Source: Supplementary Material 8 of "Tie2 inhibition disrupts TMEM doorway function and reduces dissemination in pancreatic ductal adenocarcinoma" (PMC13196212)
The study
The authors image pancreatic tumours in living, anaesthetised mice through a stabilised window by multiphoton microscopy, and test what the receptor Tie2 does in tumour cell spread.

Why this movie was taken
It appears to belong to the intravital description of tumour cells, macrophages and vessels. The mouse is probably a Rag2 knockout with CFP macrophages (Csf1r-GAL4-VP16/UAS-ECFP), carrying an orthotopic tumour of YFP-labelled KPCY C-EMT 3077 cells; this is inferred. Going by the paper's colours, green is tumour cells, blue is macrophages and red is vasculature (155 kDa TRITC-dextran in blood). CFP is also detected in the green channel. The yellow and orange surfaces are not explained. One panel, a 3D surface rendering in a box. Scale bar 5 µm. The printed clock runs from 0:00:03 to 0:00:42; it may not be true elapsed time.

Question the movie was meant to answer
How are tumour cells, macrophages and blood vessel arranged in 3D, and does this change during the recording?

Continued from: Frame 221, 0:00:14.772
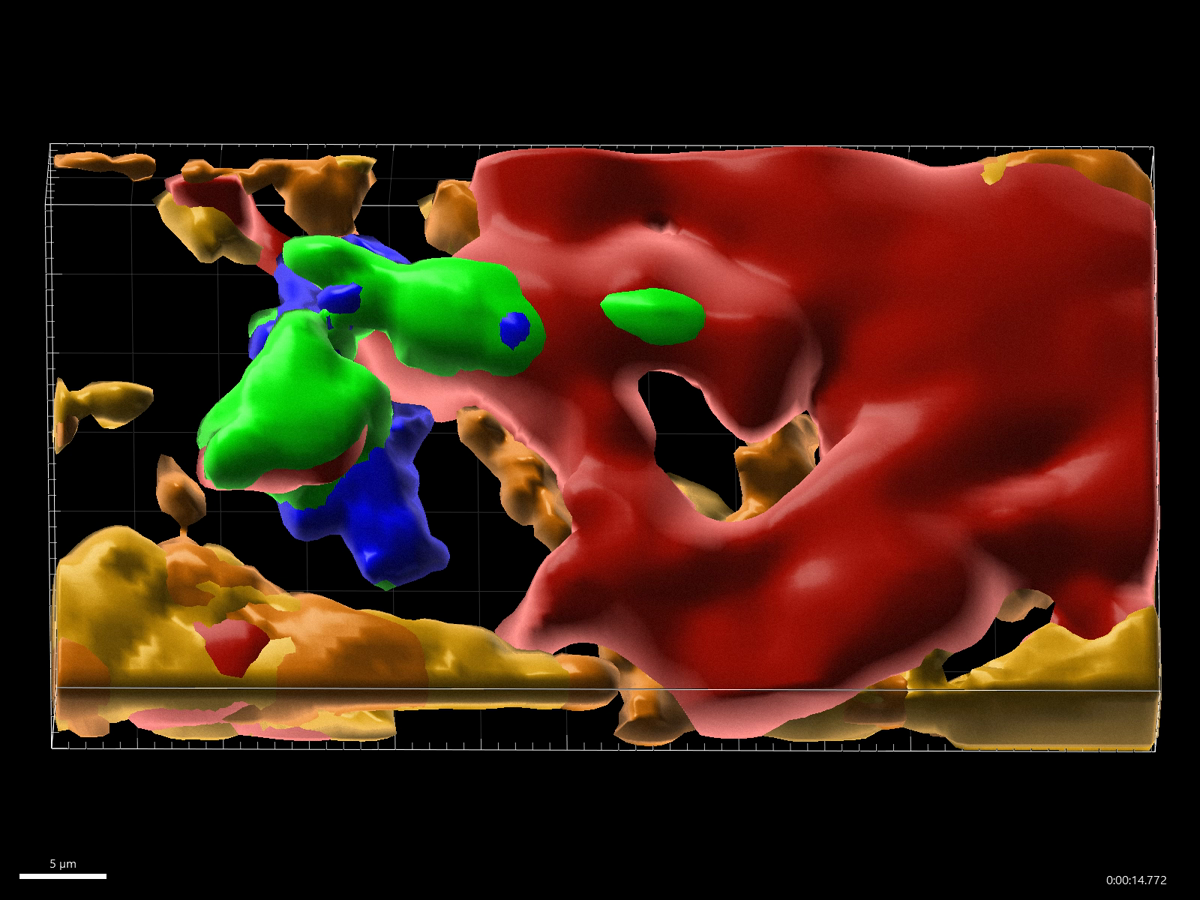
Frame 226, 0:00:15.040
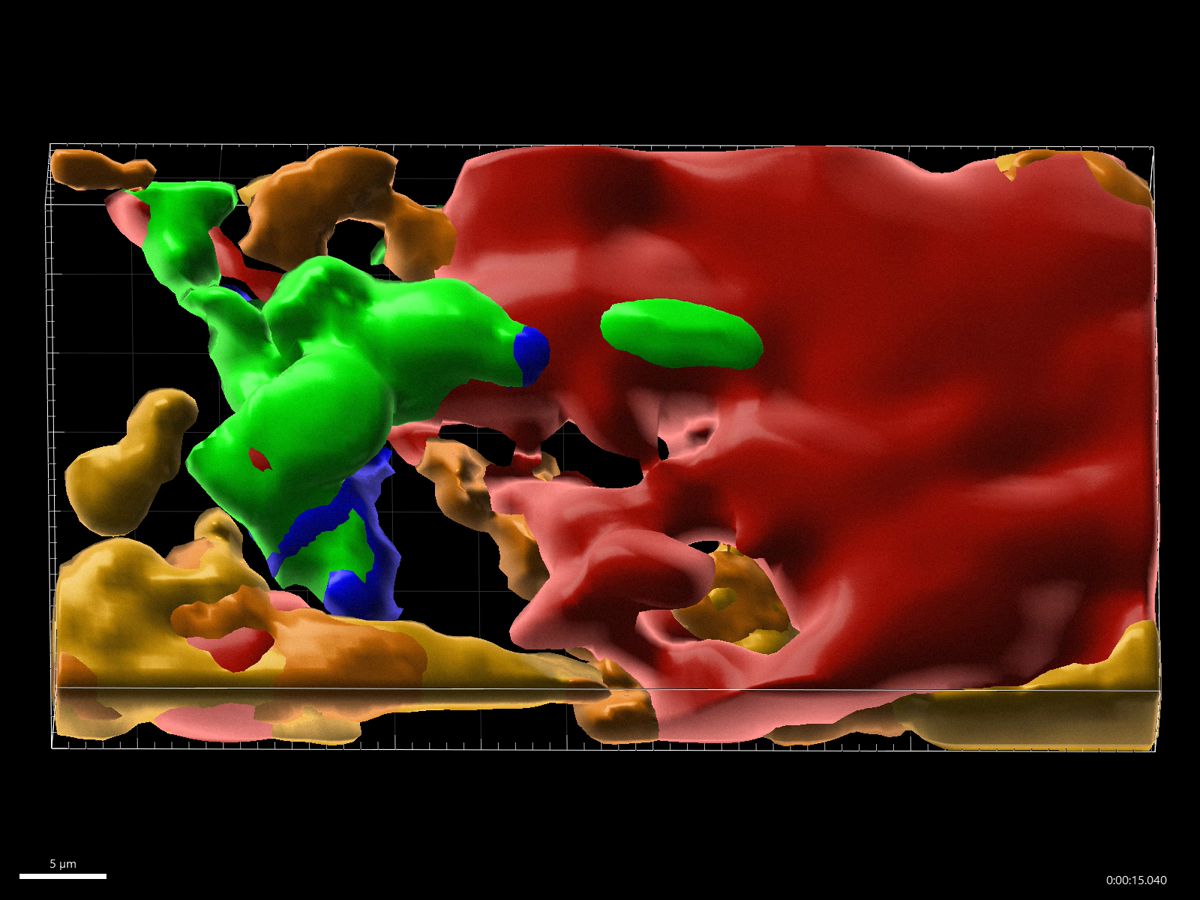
The tumour group fills out into one branched surface, in one step that is probably a new stack. The two lobes now join broadly and cover most of the macrophage surface seen between them. In the matching single plane, however, a bright rear cell and a dimmer front cell are still separate, with macrophage signal beside them, so overlap in depth probably explains the join. A rear branch regrows over former dextran and unidentified surface; its return fits repeated protrusion or unstable classification.

The leading tip barely advances but tapers, exposing more of the macrophage-signal body at its end. The separate body lengthens from about 6 to 9 µm, with its near end fixed and far end farther along the vessel. That favours elongation, or more of a tilted body coming into view, over whole-body movement; lumen entry remains unshown.

The dextran strand hugging the mixed group shrinks to a speck piercing tumour surface. It is probably enclosed or overlapped, not necessarily emptied. The macrophage's lower end reaches about 2 µm farther, yet part reads as tumour channel, as bleed-through would allow. The dextran hole largely fills while gaps open on both sides, further weakening a fixed obstacle.

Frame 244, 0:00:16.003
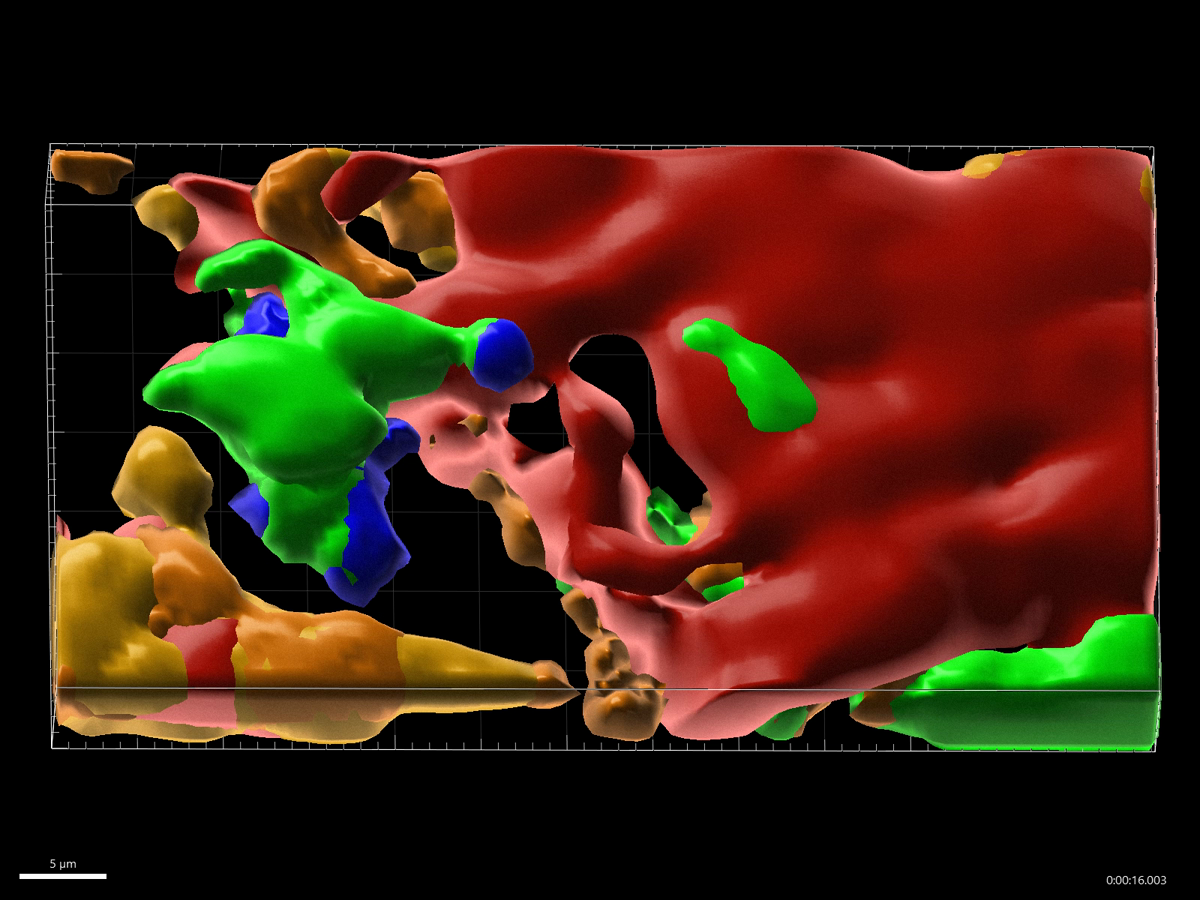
The tumour cells pull back from the tip and lose the long rear branch, in one step that is probably a new stack. Two shorter rear arms remain, with macrophage surface exposed again between them. Dextran and unidentified surface now occupy the branch's place, so retraction and reclassification both remain possible. The leading process thins to a neck ending on a 4 µm macrophage bulb. That bulb keeps the position and size of the macrophage-signal body already at the tip, so it is probably being uncovered as the tumour cell withdraws, not swelling.

The separate body stays about 9 µm long but turns and shifts about 5 µm along the vessel, both ends moving. That supports an independent cell over one hidden process. In the matching single plane, dextran around it is patchy but on average about twice tissue level, compatible with lying in or against the lumen, which does not prove entry. A 12 µm dextran gap opens near its former place.

The unidentified surface at the far lower vessel margin becomes tumour channel within nearly the same outline. At least some unidentified surface is therefore probably tumour-channel signal classed differently, which weakens my vessel-lining suggestion. More tumour cells may border this vessel than the earlier labels implied.

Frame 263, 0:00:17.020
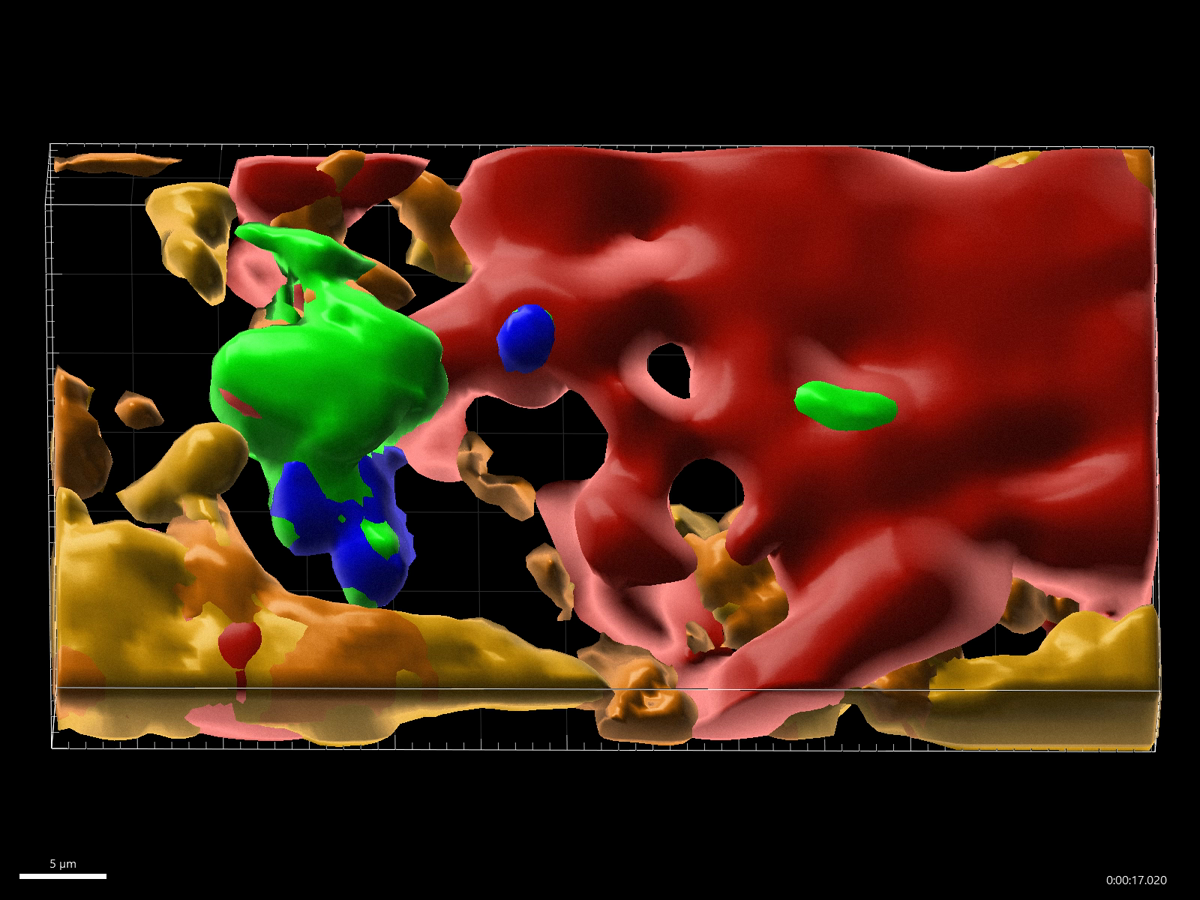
The tumour cells draw in their arms and become a more compact mass about 13.5 µm wide, in one step that is probably a new stack. The rear arm's end pulls back about 4 µm and the leading neck disappears. The macrophage-signal body that the tip had reached stays over the vessel, now isolated about 3 µm beyond the tumour edge. In the matching single plane, tumour signal just behind it has fallen to nothing, so this is a real withdrawal in that plane. Tip contact with this body has ended, at least for this stack. A flattened arm and a thin strut still reach about 5 µm toward neighbouring surfaces, so the mass has not rounded up. The mixed group turns largely to macrophage but still meets the tumour body, the steadier pairing.

The separate body shortens from about 9 to 6 µm, and its near end now lies close to its former far end. A second consecutive shift the same way strengthens the independent-body reading, though lumen entry remains unshown.

The far vessel margin reverts to unidentified surface in much the same outline, supporting unstable classification. Dextran splits the large gap into smaller holes, again suggesting variable filling or signal.

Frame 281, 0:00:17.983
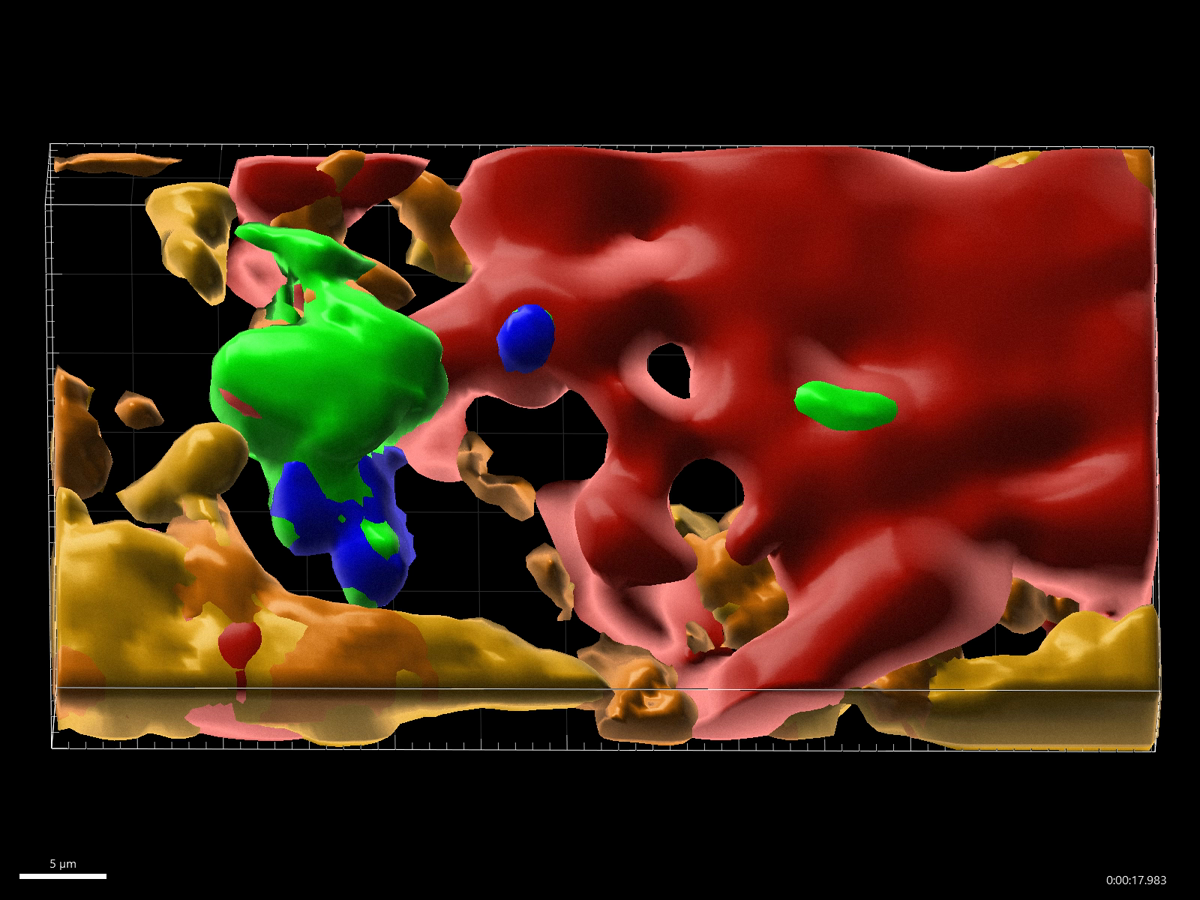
The tumour cells, macrophages and blood space did not visibly change over this interval, so this is probably the same reconstructed stack held on display. It adds no evidence that the tumour cells have settled or that their macrophage contact lasts. The tumour mass keeps its flattened arm and thin strut, still polarised or branched as a mesenchymal-like carcinoma cell could be.

The separate tumour-channel body lies beside a shallow fold in the dextran surface and is visible along its whole length. If that surface is drawn opaque, as it appears, the body is not fully buried in the dextran. In the matching single plane, however, dextran around the body averages more than twice tissue level, with one dim sector. It therefore probably lies partly within or hard against the lumen, and completed intravasation is possible but not shown here.

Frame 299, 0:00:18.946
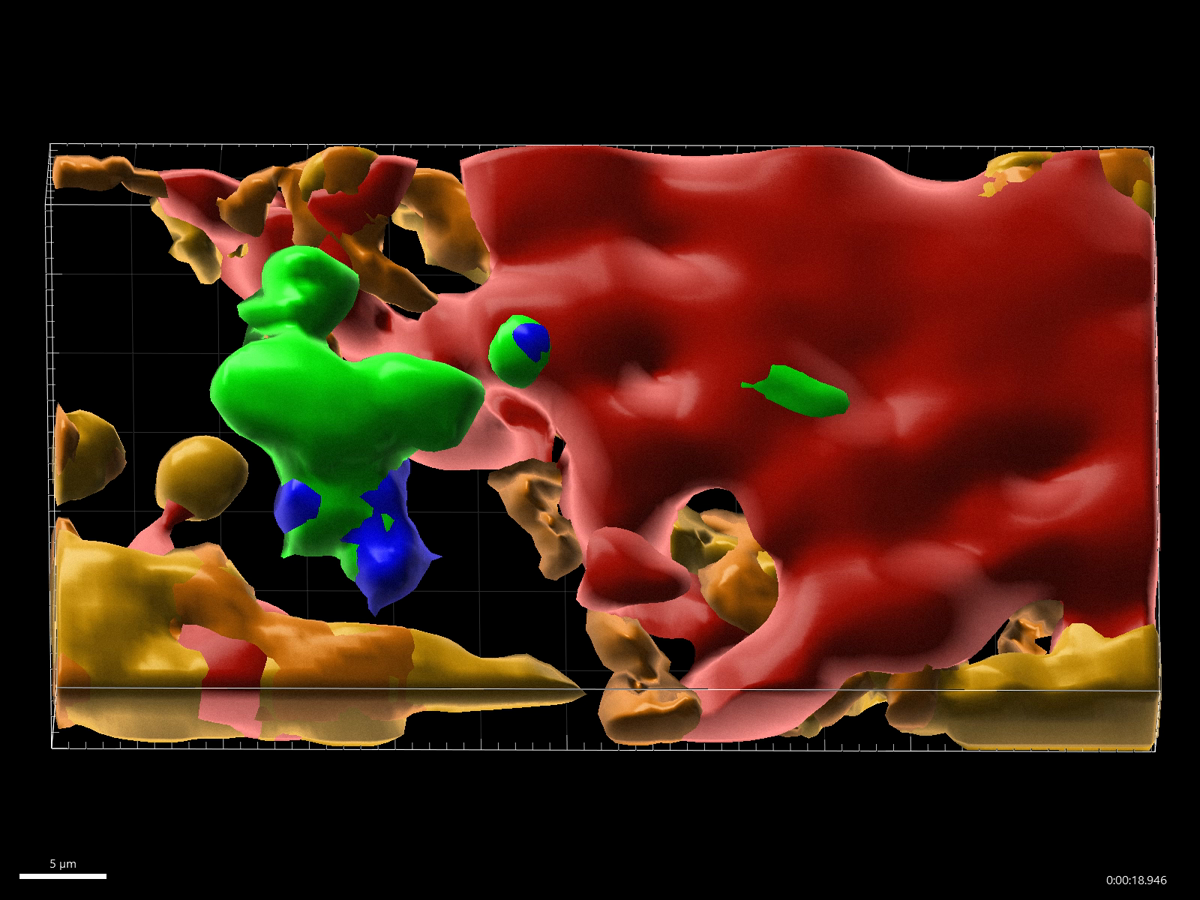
A tumour cell pushes a lobe about 2 µm back toward the broad vessel while dextran fills much of the space ahead, in one step that then holds, so this is probably another stack. Its left-behind flank stays put, favouring protrusion over drift, though a redrawn surface remains possible. The former arm and strut become a rounded lobe on a narrow neck, perhaps a withdrawn protrusion or an adjoining cell.

The lobe now ends about 1 µm from the macrophage-signal body over the vessel. That body's surface turns mostly to tumour channel with size and position nearly unchanged, yet in the matching plane its macrophage signal remains strong and slightly exceeds its tumour-channel signal. It is therefore still probably a macrophage process or fragment, with CFP in both channels. The mixed group flips patchily too, yet still joins the tumour body.

The separate body moves back about 3 µm toward the main cells, trailing a thin point that way, and stays ringed by dextran at more than twice tissue level in that plane. This argues against steady travel or rapid washing along the vessel, but not against a wandering or loosely held cell. One dextran hole closes and the largest shrinks to a slit, again favouring variable filling or signal over fixed pillars.

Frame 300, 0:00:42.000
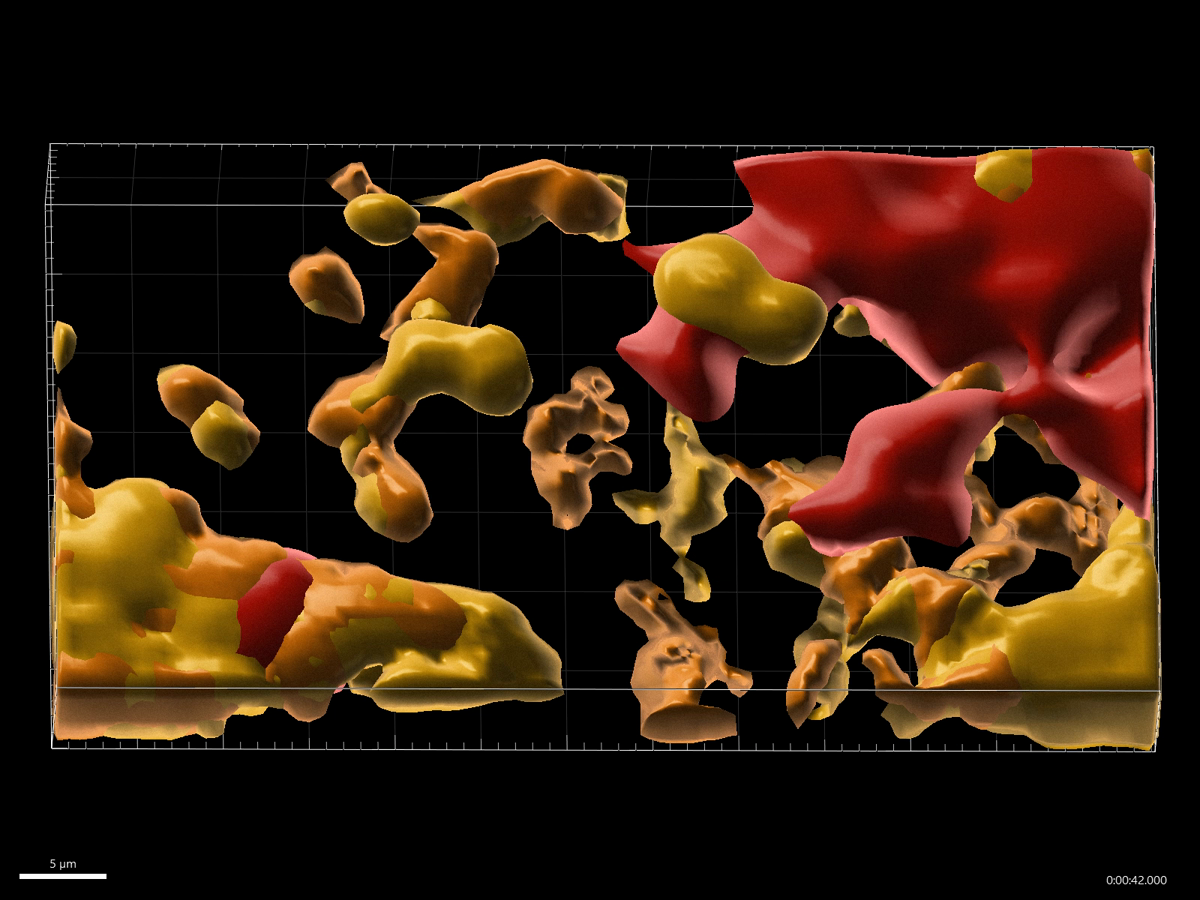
The vessel has lost most of its dextran-filled outline, to roughly a third of its visible area, and no selected tumour-cell or macrophage surface remains. If the clock counts stacks, 24 have been skipped, so the order of events is unseen here. The matching single-plane recording, which runs through them, shows that the dextran loss is real and local: signal in this end of the vessel falls by about three quarters from the previous stack shown, against roughly a quarter in a neighbouring vessel. Poor filling, local collapse or a shifted plane remain possible.

The tumour cells have not all left. The 10 µm unidentified body over the remaining rim coincides with strong tumour signal in that plane, so the absence of labelled surfaces is partly a matter of classification or object selection. The two unidentified classes may be unselected tumour and macrophage signal, which would make my vessel-lining suggestion wrong. If so, the lobed body and column near the former tumour-macrophage site could be a surviving cell pair.

During the skipped stacks, compact tumour-signal bodies appear farther along the vessel, enclosed by bright dextran. That is good evidence of tumour material in the lumen. Whether it is the body seen ahead of this group is probable but not certain, because its path is not unbroken.

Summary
Tumour cells reach blood by crossing the vessel wall. In breast cancer, this happens where a tumour cell, a Tie2-expressing macrophage and the endothelium meet (PMC8616247). Here, a small group of tumour cells and macrophages lies beside a broad dextran-filled space. The scene changes each time the clock passes a whole second and then holds, so the clock probably counts stacks and true speed is unknown. The study's matching single-plane recording (Supplementary Material 4) shows the same cells stack for stack.

By 0:00:07 the tumour cell extends along the vessel until its tip reaches a small, nearly stationary macrophage-signal body, while its rear recedes. From 0:00:10.9 tumour signal grows past that body as a bulb, which by 0:00:12.7 is a separate 10 µm rod. A second finger and body follow at 0:00:13 to 0:00:14.8. The later body moves along the vessel, then partly back. By 0:00:17 the tumour edge has withdrawn, leaving the macrophage-signal body isolated. Dextran near the tumour group fades through 0:00:08, recovers in part, and is largely gone at 0:00:42, when no selected cell surface remains.

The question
The movie answers this partly. Tumour and macrophage surfaces adjoin beside the blood space (0:00:03, 0:00:07 and 0:00:15), an arrangement compatible with a doorway. It does change. Contact at the tip lasts from about 0:00:06 to 0:00:16 and then breaks, while the mixed group's pairing recurs through 0:00:18.9, although CFP bleed-through could exaggerate it. Some reshaping is cell protrusion or movement, because the same changes appear in the single plane and nearby structures do not move with them. Without labelled endothelium or Tie2, a doorway is not shown, and the rendering alone does not show intravasation. The single-plane recording goes further: during the stacks skipped before 0:00:42, compact tumour-signal bodies lie enclosed by bright dextran farther along this vessel. Entry from this site is therefore probable, though the track is not unbroken. The missing surfaces at 0:00:42 are at least partly relabelling or selective display.

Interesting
1. Bodies leave the tumour tip twice (0:00:11.8 to 0:00:12.7, and 0:00:13 to 0:00:14.8), just past the macrophage-signal body. They could be small cells squeezing through one after another, or cytoplasmic fragments shed from a protrusion. The lengthening of the first slightly favours cells, with low confidence. A nuclear label with labelled endothelium would separate these.

2. Dextran is lost in the vessel beside the tumour group, while a neighbouring vessel changes much less. Local compression, plugging by cells or unstable perfusion is more likely than bleaching; a focal shift is not excluded. Line-scan blood-cell velocity, an endothelial label and a second plasma tracer could separate these.

3. Tumour and macrophage classes swap within similar outlines in the mixed group and in the small body on the vessel. In the single plane that small body has the signal ratio of macrophages, so bleed-through is most likely there. Macrophages carrying engulfed tumour material, or cell fusion, could also give double signal in the mixed group; my confidence in these is low. Spectral unmixing with single-colour controls, then sorting double-positive cells for imaging and genotyping, would test this.

